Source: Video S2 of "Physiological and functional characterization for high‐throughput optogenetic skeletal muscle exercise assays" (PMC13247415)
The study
The authors grow flat sheets of skeletal muscle from C2C12 mouse myoblasts carrying the blue-light-gated channel ChR2(H134R), tagged with tdTomato. The sheets are differentiated on fibrin gels with 25 µm parallel grooves. The authors measure how the muscle responds to light, then study light-driven exercise and gene expression.

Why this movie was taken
It is part of the light-response characterization, done on day 9 in differentiation medium, without prior exercise. Here 470 nm light is kept on continuously rather than pulsed. The view is greyscale, from an inverted brightfield microscope with a mono camera; no fluorescent marker is described for it. Background lighting in these experiments was a red flashlight, chosen to avoid unintended stimulation. The printed label gives light intensity (1.3 µW mm-2 in the first frame, 9.8 µW mm-2 in the last). Recordings were made at 30 frames per second; playback speed and scale are not stated. Whether all segments show the same tissue or field is unsure.

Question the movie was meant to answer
How does the muscle sheet move under continuous light, and does this differ between light intensities?

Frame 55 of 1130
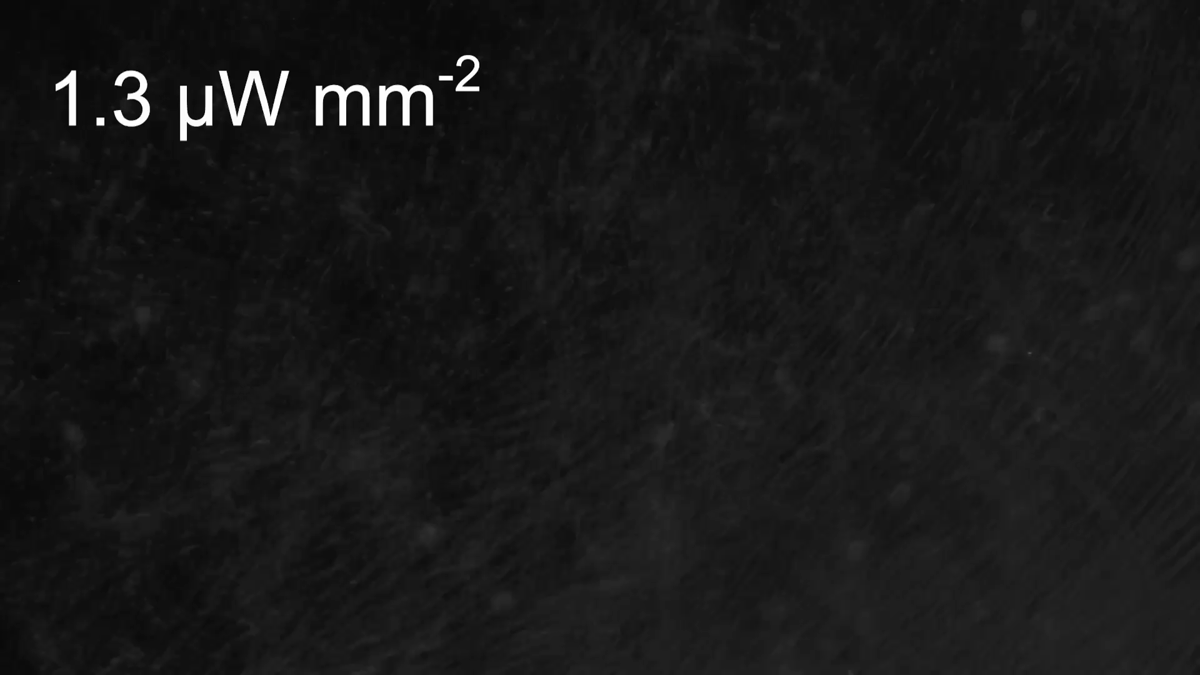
The tissue is a sheet of multinucleate myotubes, fused from C2C12 myoblasts and anchored to a soft fibrin gel whose grooves guide their alignment. Fine, roughly parallel streaks across much of the sheet probably mark myotubes or the grooves beneath them; elsewhere the texture is patchier, and scattered rounded bodies could be unfused or dying cells.

Each myotube carries ChR2(H134R), a cation channel opened by blue light. Its inward current depolarises the membrane, and if threshold is reached, sodium channels fire an action potential. In skeletal muscle, voltage sensing by the L-type calcium channel then opens ryanodine receptors; released calcium lets myosin pull on actin, and the sheet deforms its gel. Calcium pumping into the sarcoplasmic reticulum allows relaxation.

Continuous light poses a specific test. ChR2 current peaks, then settles to a smaller plateau, so a myotube could twitch once, fire repeatedly, hold a fused contraction, or fall silent as sodium channels inactivate. Intensity sets how much current opposes the resting potential, and 1.3 µW mm⁻² is the weak end here.

The sheet looks intact, but one still frame cannot separate rest from contraction. The dim view suggests that blue light is still off, with only red background lighting, though this is unconfirmed.

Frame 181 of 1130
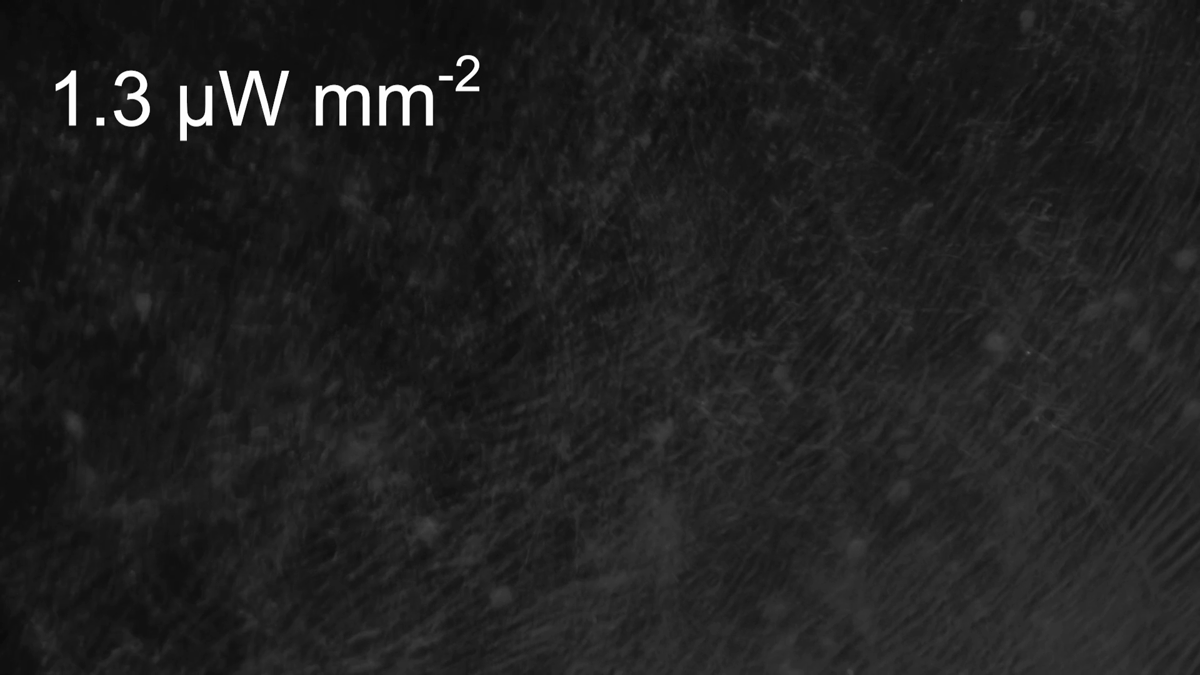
The myotubes contract repeatedly and on a steady beat while the light still appears to be off. The patchy tissue is pulled and let go five times, with peaks near frames 63, 90, 120, 150 and 178, about 29 frames apart or close to 1 s if playback is real time at 30 frames per second. Frame 181 catches the end of the fifth pull. Between pulls every structure returns to the same place.

The whole sheet moves in much the same direction, but unevenly: the patchy region travels about twice as far as the clearly streaked region. That gradient argues against stage drift. Active myotubes are probably dragging their neighbours, passive cells included, through the soft fibrin; the less mobile area may have fewer active myotubes, stiffer anchorage or balanced opposing pulls.

The view brightens only slowly and smoothly across these twitches. In the companion recording of a single light pulse, blue light brightens the view abruptly and turns bright structures dark; neither happens here. The beat is therefore probably spontaneous: C2C12 myotubes on other soft gels also begin strong spontaneous contractions after about 10 days of differentiation (PMC7411013).

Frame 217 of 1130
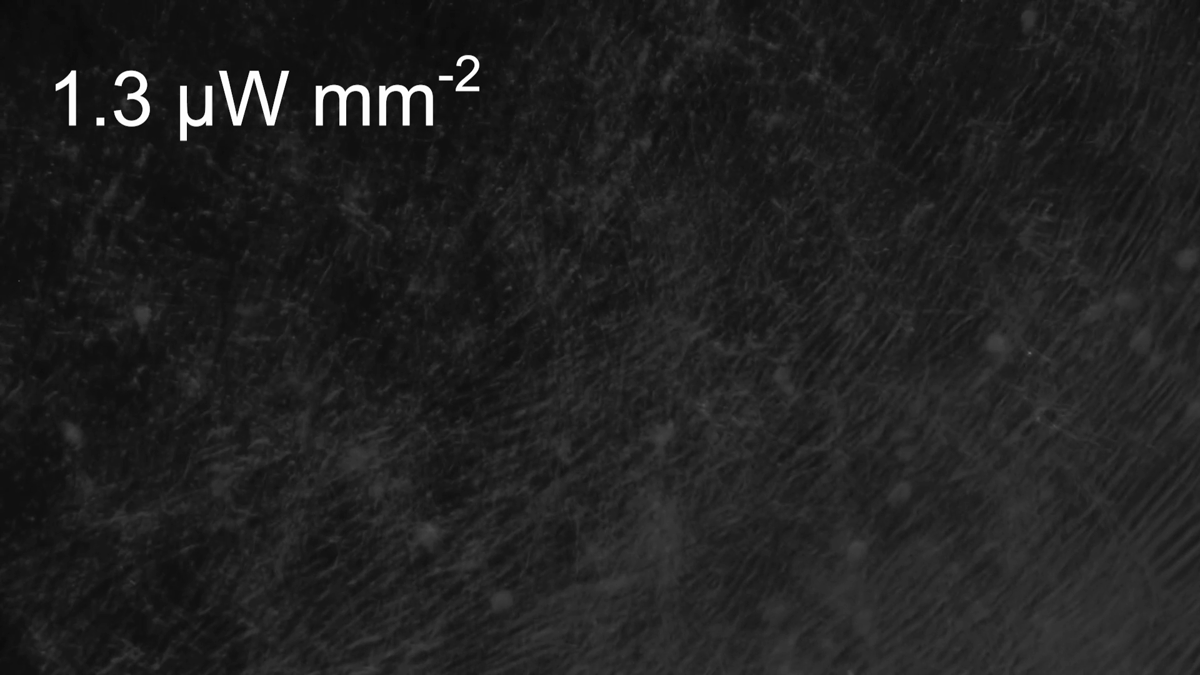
The myotubes finish relaxing and make one more twitch on the same beat. The patchy region is back at rest by about frame 187, begins to shift at 203, is pulled farthest near 207, has mostly recoiled by 211 and is home by 213 to 217. The streaked region moves about half as far, so the same part of the sheet probably drives each pull.

Each return implies that calcium is pumped back into the sarcoplasmic reticulum, crossbridges detach, and the stretched gel and tissue recoil. This twitch lasts about 10 frames, roughly 0.3 s if playback is real time, and follows the last by about 30 frames, or 1 s.

Six twitches at nearly equal intervals make this a rhythm, not chance firing. No light step accompanies any of them, so intrinsic pacing is the likelier cause: one or a few myotubes may repeatedly drift to threshold, or a coupled group may fire together. Nothing here reports membrane voltage, so how the beat is set remains a guess.

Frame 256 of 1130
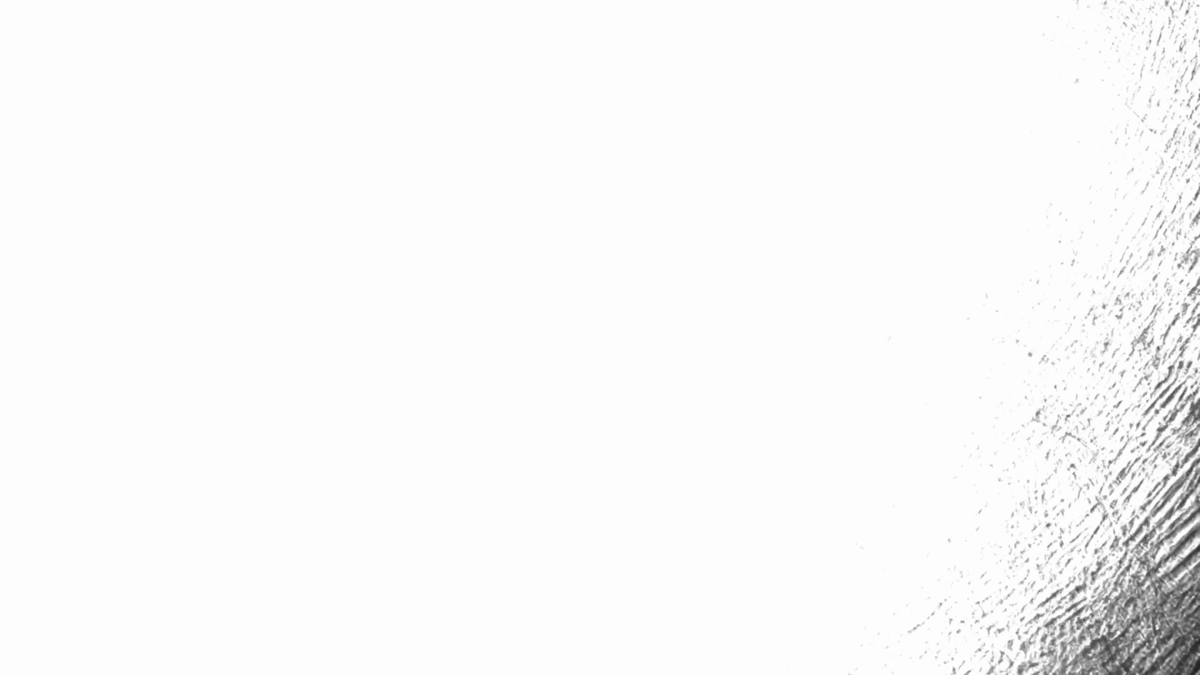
The muscle is relaxed when last clearly seen, then blue light most likely comes on. From frame 217 to 225 the rounded bodies and streaks stay at rest; by 227 almost the whole view has saturated in a single step. In the companion recording of a light pulse, blue light brightens the view just as abruptly, so this is probably 470 nm light onset. The six twitches before it then belong to the dark and were probably spontaneous.

By frame 256 ridges and crossing strands have slowly come back into view at the streaked edge and match those seen before, so this is the same tissue and field. The glare recedes too gradually to be the light itself changing; the camera is probably adjusting.

ChR2 should now be passing inward current. At such dim light its opening may be slow, because in other work the activation and inactivation of this variant slow strongly as irradiance falls (PMC3772068). For about 30 frames, 1 s in real time, the responsive region is washed out, so the first response cannot be seen.

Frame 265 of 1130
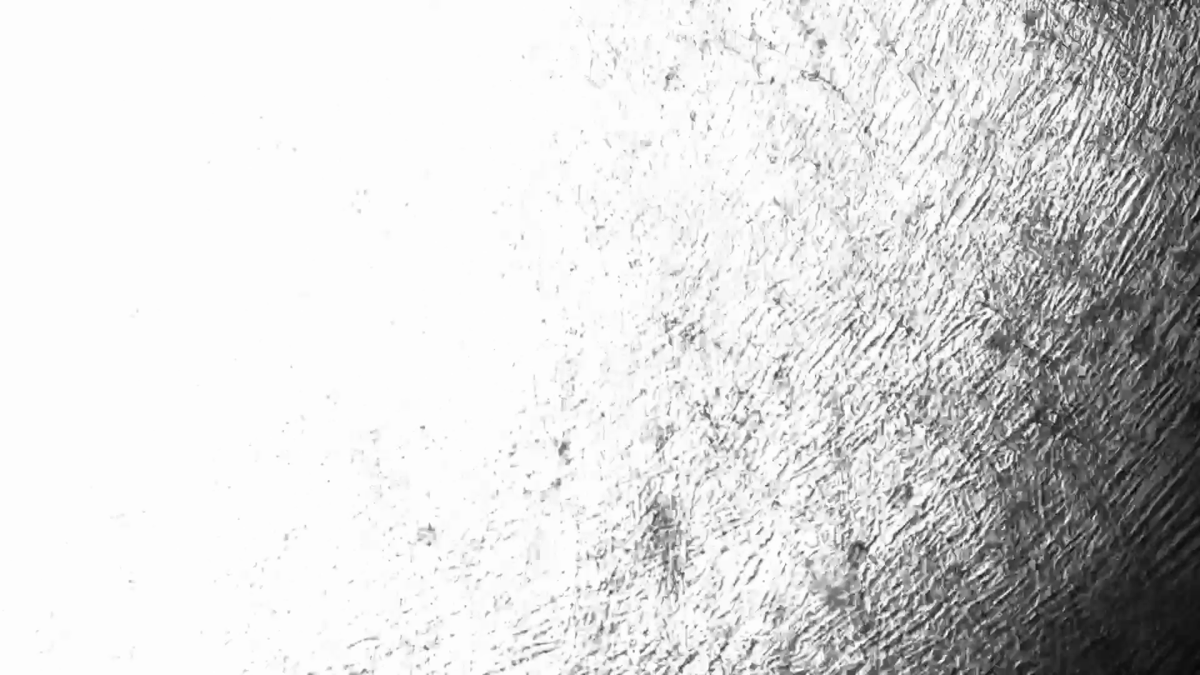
The sheet twitches as it comes back into view. At frame 259 the ridges and crossing strands near the streaked edge smear, at 261 they sit displaced in the same direction as the dark-phase pulls, and by 263 they are back, holding place at 265. Tissue nearer the middle moves more than the far edge, the same gradient as before. This is most likely a brief contraction and recoil, complete within about 6 frames, 0.2 s in real time, since a change of focus or exposure would not displace tissue and bring it back.

It comes more than 30 frames after the glare began, and any earlier response to light was hidden. The return to rest shows calcium being cleared and argues against a fused contraction at this moment.

The rounded bodies that were bright against the tissue before the glare are now dark against it, the look seen under a blue pulse in the companion recording. That supports 470 nm light being on while the camera adapts. One twitch cannot yet separate a light-driven spike from the continuing spontaneous beat.

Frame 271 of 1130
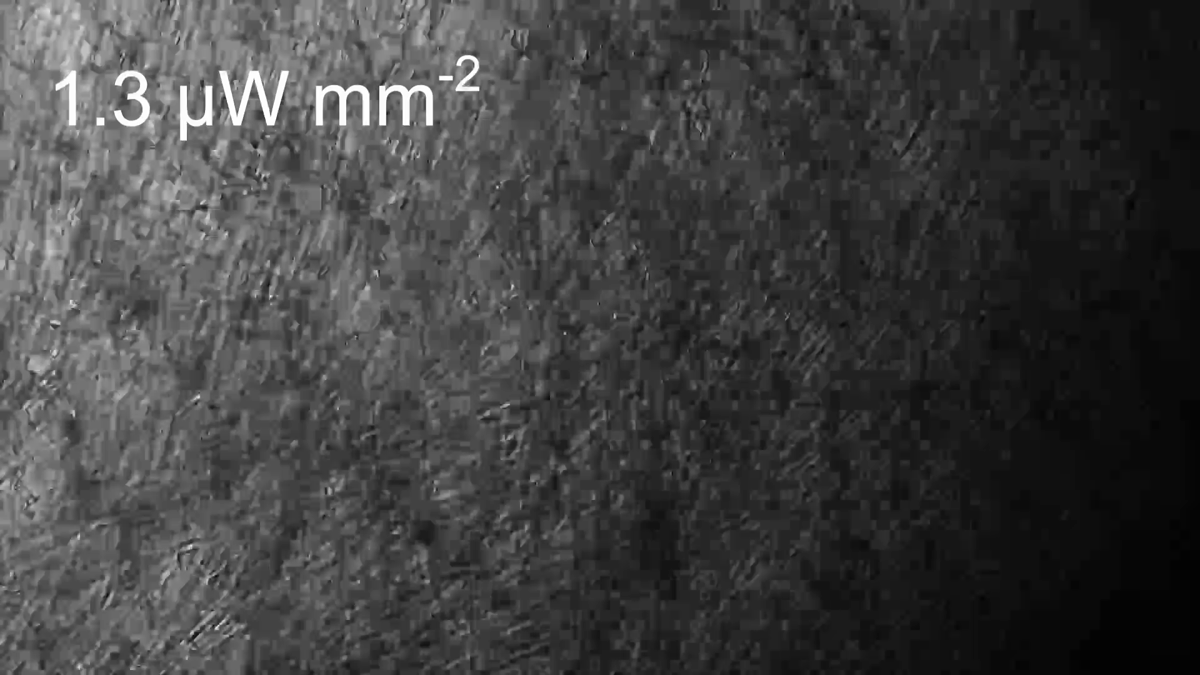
The myotubes contract again as the glare fades. From rest at frame 265 the sheet is pulled in its usual direction at 267, reaches its farthest near 269 and is already recoiling at 271, although compression of the last frames makes exact positions coarse.

This twitch follows the one at 259 to 261 by only about 9 frames, 0.3 s in real time, whereas the dark-phase beat was about 1 s. The myotubes are therefore firing sooner after each spike, as expected if steady ChR2 current brings the membrane back to threshold faster. Two twitches are a thin sample, and a spontaneous burst is still possible.

Structures remain dark against a brighter background down to frame 271, so blue light is probably still on and the fall in brightness is the camera cutting its exposure. Recoil under light shows that the sheet is not locked in fused tetanus, and a further twitch argues against lasting sodium-channel block.

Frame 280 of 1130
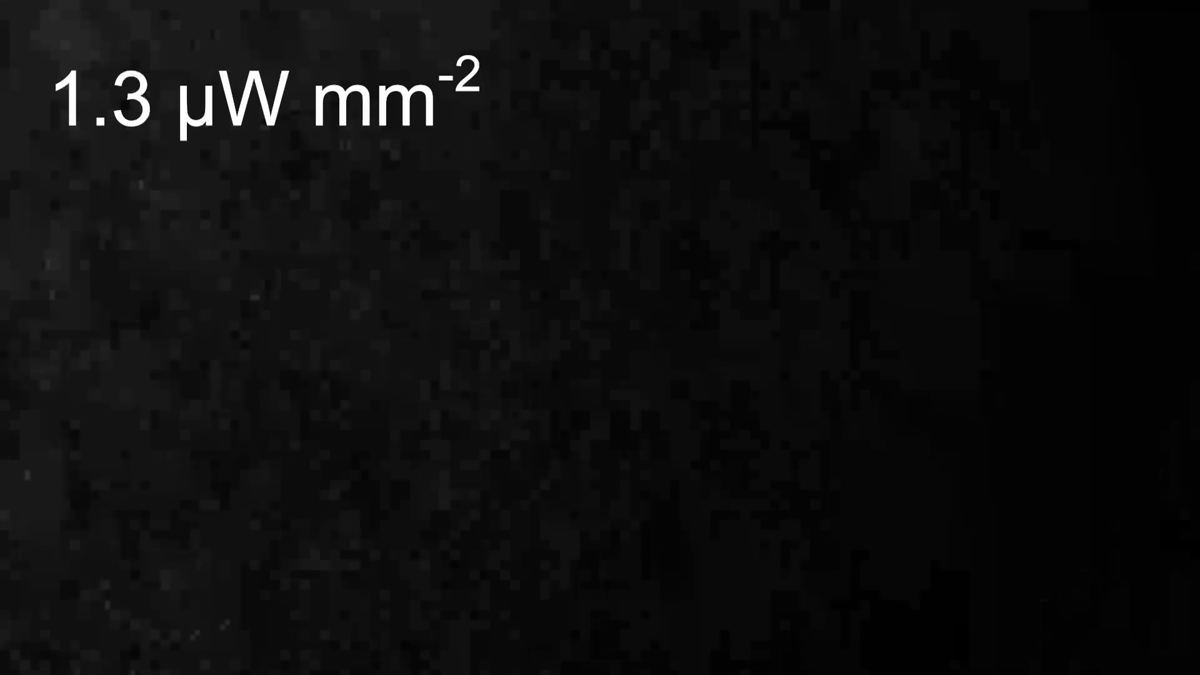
The sheet finishes relaxing from its last twitch, then passes out of sight. The displaced structures are close to rest by frame 273, the last frame in which they can be followed, and only coarsely. From 275 to 280 almost no tissue is visible, so the myotubes could be resting, twitching or holding tension; this darkness is missing evidence.

The dimming spans several frames, while an LED stops abruptly, and the structures kept their dark-on-bright look for as long as they could be seen. The likeliest cause is a camera overshooting after the glare, with 470 nm light still on. The label stays bright, so the movie is not simply fading out.

If so, ChR2 keeps passing current through this gap. The prompt recoil by 273 suggests that calcium was cleared with the light still on, leaving the myotubes ready to fire again.

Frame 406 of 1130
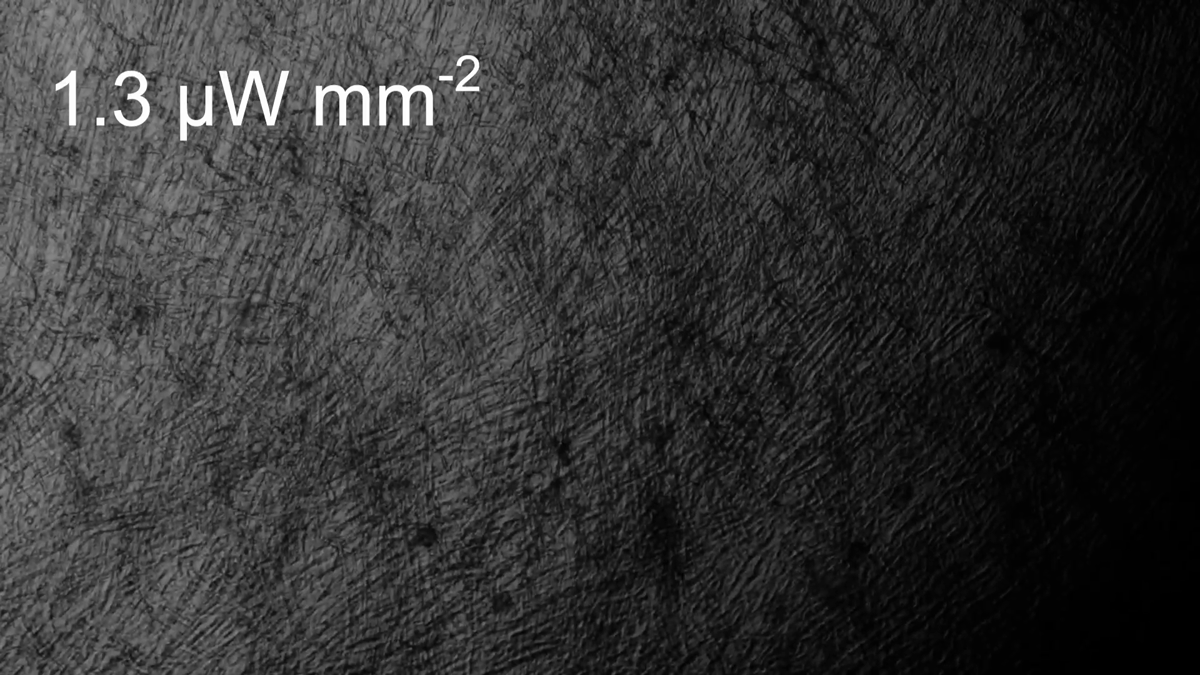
The myotubes twitch over and over as the sheet becomes visible again. Seven pulls can be followed, peaking near frames 298, 319, 329, 350, 361, 377 and 393, with full return to the same position between nearly all of them. They are spaced by 10 to 21 frames, about 16 on average, or 1.9 per second in real time, against one per second before the glare. Any twitch while the view was too dark, before about frame 293, is lost.

The pattern is less even than the earlier beat: gaps of about 10 frames often follow gaps of about 20, as if some spikes come in pairs. Bodies and strands stay dark against a brighter background, so 470 nm light is probably on throughout and the slow brightening is camera recovery.

Sustained ChR2 current is the likely reason for the faster rate, bringing the membrane back to threshold sooner in tissue that already paces itself. Complete relaxation shows that calcium is cleared each time, so even a constant stimulus yields separate twitches, not tetanus. The patchy region again moves most, so the same part of the sheet probably drives both rhythms.

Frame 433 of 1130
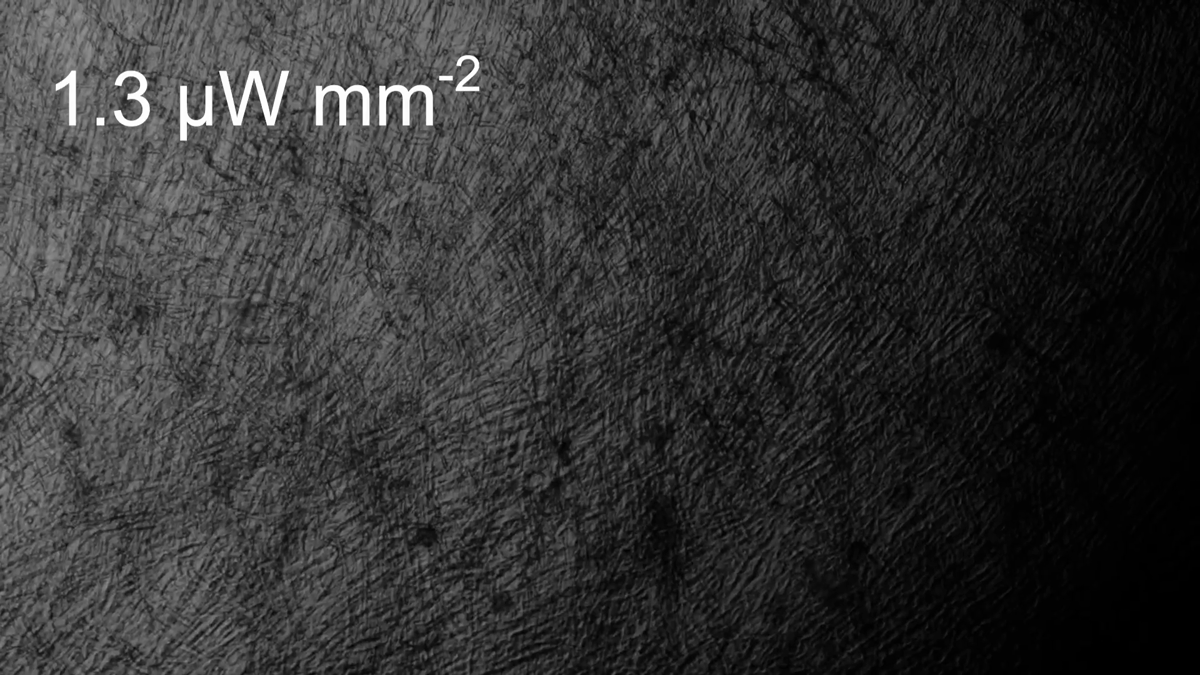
The myotubes keep up the same firing, with two more twitches that relax fully in between. The sheet is at rest at frame 406, is pulled farthest at about 413, recoils by 419, is pulled again at about 425 and is home by 431. The two peaks are 11 to 12 frames apart, 0.4 s in real time. The patchy region moves most and the streaked side less than half as far, so contraction is probably strongest locally, with neighbours dragged along through tissue and fibrin.

These pulls are about as large as those seen since the view recovered, so several seconds of probable continuous light have not fatigued the muscle or silenced it. Calcium is cleared between twitches, as tension falls each time, and the membrane recovers enough to spike again.

Twitches before the glare came about 1 s apart. Since the view recovered they have averaged about half that spacing in the same tissue, with no step in illumination at any individual twitch. This is what a steady depolarising ChR2 current should do to cells that already pace themselves: speed their firing without dictating each beat.

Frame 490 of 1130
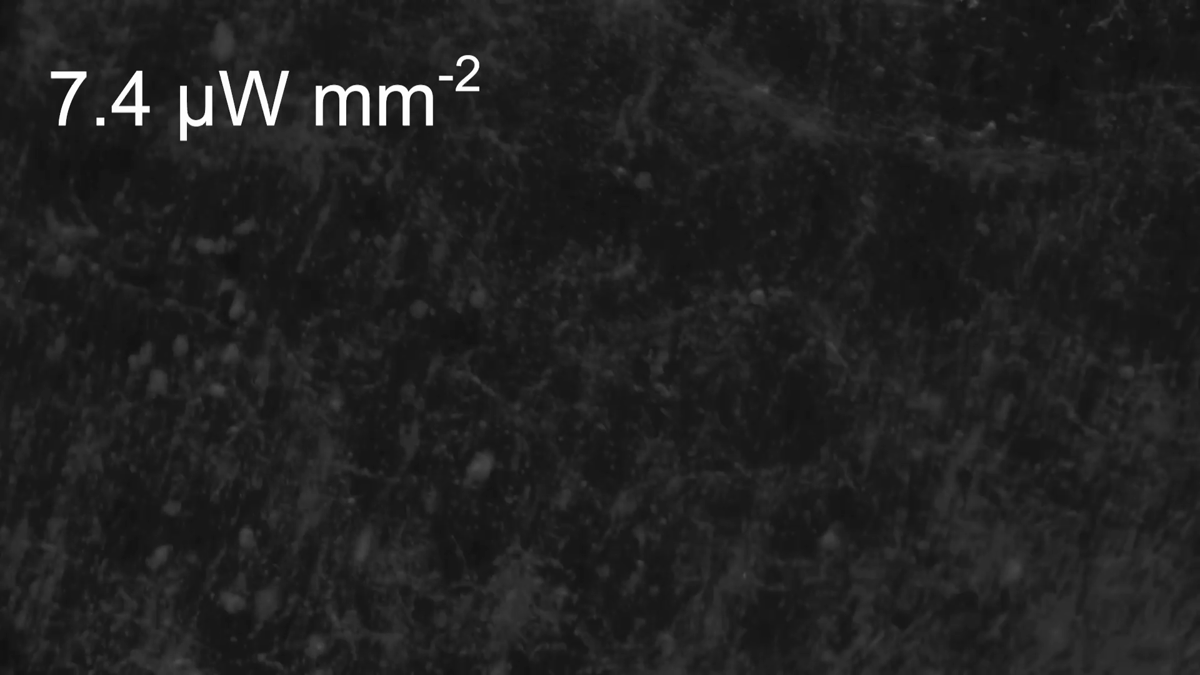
The movie now moves, after a black interval, to a 7.4 µW mm⁻² trial, and the muscle appears to be settling from a pull that began before the segment starts. At frame 489 the tissue sits slightly displaced and by 491 it has largely recoiled, so this first view is not quite rest.

None of the ridges or dark bodies of frame 433 can be matched. The view also fails to match the first trial before its glare, when lighting was similar, so this is another field or another tissue, not the same field lit differently. Faint, less ordered strands and scattered bright bodies, possibly unfused or dying cells, lie on a dark background. Differences between the two trials may therefore reflect the muscle as well as the light.

Bright bodies on a dark background are the look seen before the earlier glare, so blue light is probably still off. The nominal dose to come is nearly six times higher, but both lie far below the 0.34 to 5.5 mW mm⁻² over which ChR2(H134R) current was measured in other work (PMC3772068). Its current should rise with dose, so myotubes that stayed subthreshold might fire, and active ones might fire faster or fuse their twitches.

